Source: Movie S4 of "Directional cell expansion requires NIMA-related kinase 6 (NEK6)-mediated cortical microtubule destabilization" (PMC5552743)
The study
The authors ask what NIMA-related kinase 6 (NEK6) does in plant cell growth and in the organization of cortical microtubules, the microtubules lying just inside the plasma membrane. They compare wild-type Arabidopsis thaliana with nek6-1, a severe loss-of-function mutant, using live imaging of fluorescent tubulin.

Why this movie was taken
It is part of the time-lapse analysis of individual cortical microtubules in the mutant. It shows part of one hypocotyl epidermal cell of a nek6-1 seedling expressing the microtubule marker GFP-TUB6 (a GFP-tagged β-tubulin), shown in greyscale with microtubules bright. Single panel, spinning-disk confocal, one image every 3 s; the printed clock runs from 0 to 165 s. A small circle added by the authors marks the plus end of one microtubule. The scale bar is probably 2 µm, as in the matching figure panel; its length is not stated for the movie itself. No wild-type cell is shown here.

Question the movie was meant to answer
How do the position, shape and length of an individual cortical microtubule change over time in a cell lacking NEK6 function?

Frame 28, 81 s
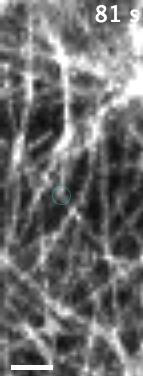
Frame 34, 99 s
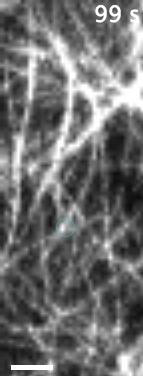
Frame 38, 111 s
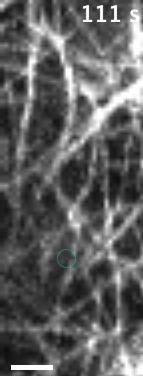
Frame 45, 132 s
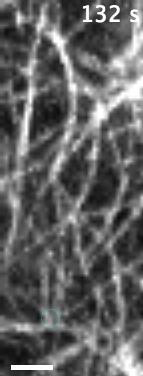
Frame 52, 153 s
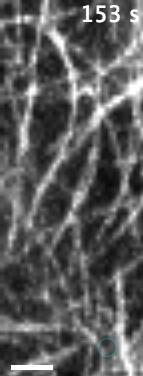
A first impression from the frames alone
Bursty tip travel may hide nearly steady assembly. Frames: mark displacement ranges from almost nothing (90-99 and 141-144 s) to about 13 µm/min (99-105 s), if the bar is 2 µm. The traced path lengthens much more evenly, from about 5.4 µm at 75 s to 7.9 µm at 99 s and 14 µm at 150 s. That is roughly 6 and then 7 µm/min. Inference: tubulin may be added at a fairly constant rate, with excess length stored in the bow whenever the tip is held. If so, rates and pause frequencies from tip displacement would misreport dynamics for any loosely anchored microtubule, including in a mutant comparison. The path rests on three time points and an uncertain link to the tip.

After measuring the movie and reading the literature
Steady hidden microtubule growth is not shown
In the one microtubule marked here, the traced length grows about as unevenly as the tip moves once both are averaged over the same times, so this movie does not show steady growth hidden behind a bursty tip, although it cannot rule out some growth stored in the bend late on.

What cannot be tested comes first. This is one microtubule in one cell. There is no EB1 marker and no fixed mark on the lattice, so assembly cannot be separated from sliding. No wild-type filament or second mutant filament was traced.

A plus end that has come loose from the membrane can bow sideways. If its tip is then held, added tubulin could go into the bow. The first reader proposed this because the tip mark moves in bursts while the traced length seemed to grow steadily.

The uneven tip motion is there: 1.7 µm/min over 90-99 s, then 11.2 over 6 s. The reader's two path rates are roughly right; mine are 6.2 and 7.5 µm/min. But the path was averaged over 24-51 s and the tip over 3-9 s. Over the same long intervals the tip moves at 5.3 and 6.3 µm/min, just as evenly. At equal windows, length varies about as much as tip displacement: 31% versus 29% at 9 s, 17% versus 18% at 15 s.

Several measurements go the other way. Against the straight anchor-to-tip distance, length is steadier over 75-150 s (31% versus 47% at 9 s). Most of that gap goes when the trace stops at 135 s (28% versus 31%). Length and tip rates correlate only weakly over 75-150 s. Of three slow spells of the tip, length clearly slows in one (63-78 s, microtubule straight, mostly before the reader's window). It is ambiguous in one (90-99 s). In the third (141-144 s) it seems to keep growing, as the reader predicts, but the trace there hooks along another filament and then appears to shrink.

The tip position is itself uncertain. The paper's Fig. 3b line ends 0.3-1.4 µm from the movie's circle in the seven frames compared, RMS 0.78 µm by my hand digitising. That could make or erase short bursts; I did not test that it did. Lengths along the authors' lines also grow unevenly, 3-14 µm/min.

The mechanism is already suggested in print: in Arabidopsis a weakly anchored microtubule stalls at another and bends, presumably because its end keeps polymerising (PMC4715342). Only the size of a bias in measured rates would be new, and this movie does not establish it. None of four other movies opened was a measured test.

My conclusion, about 55% likely, is that the strong contrast is mainly an effect of unequal windows. Real growth and pause, modest storage, and sliding all remain possible.

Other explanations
1. Real growth and pause of the plus end, with little storage before 135 s (about 20% as main cause). For: contour and mark both slow at 63-78 s while the microtubule is straight, after 15.1 and 14.6 µm/min over 57-63 s; Table S2 gives 21.48% pause and 7.59±1.60 µm/min growth in nek6-1, though in cotyledons. Against: 1 of 3 slow spells, tip dim at the crossing, mark uncertain by about 0.8 µm.

2. Reader's idea: near-constant assembly, excess stored in the bow (about 15%). For: contour steadier than chord over 75-150 s; excess rises at 105-114 s and after 135 s; contour continues at 141-144 s and perhaps 90-99 s. Against: length slows with the tip at 63-78 s, the reader's refutation criterion; no advantage over mark displacement at 9 s and little at 15-24 s; the late rise rests on an ambiguous trace.

3. Sliding of polymer into the traced stretch (about 10%). For: in animal cells bends form by transport to a pinned point (PMC4790857); the anchor row's ridge shifts from x=62 to 75 px, so the anchor is not a material point. Against: nothing tests it either way here.

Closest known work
PMC4715342 (passages opened) is nearest. In Arabidopsis it describes a less anchored cortical microtubule that detaches, re-attaches, meets another, stalls and bends, 'presumable due to force of continued polymerization at the stalled plus end'. It also reports pauses at encounters and compares clasp-1 with wild type. Same: the proposed mechanism. Different: no near-constant assembly rate or contour-versus-tip bias in the passages read. What would be left as new is only the size of that bias, which this movie does not establish.
PMC4790857 (passages opened), LLC-PK1 cells: excess length as contour minus end-to-end distance; bends from transport to pinning points. Different: animal cells, dynein.
PMC5552743 (source, opened): detachment and distortion in nek6-1.

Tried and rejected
Circle detected in 55 of 56 frames (none at 42 s). No drift and no repeated images; overall brightness drops at 108-111 s, inside the reader's window. Path traced with nine ridge settings per frame; the spread does not capture choosing the wrong filament, and the trace looks wrong or doubtful at 81 s and 138-147 s. Fig. 3b lines hand-digitised as a second contour. Not run, no calls left: tracing S5 or a wild-type filament, measuring S3, opening S9-S10. Withdrawn from my first version: the 70% confidence and the title saying tip and length are equally uneven, which ignored the chord comparison and the count of slow spells.

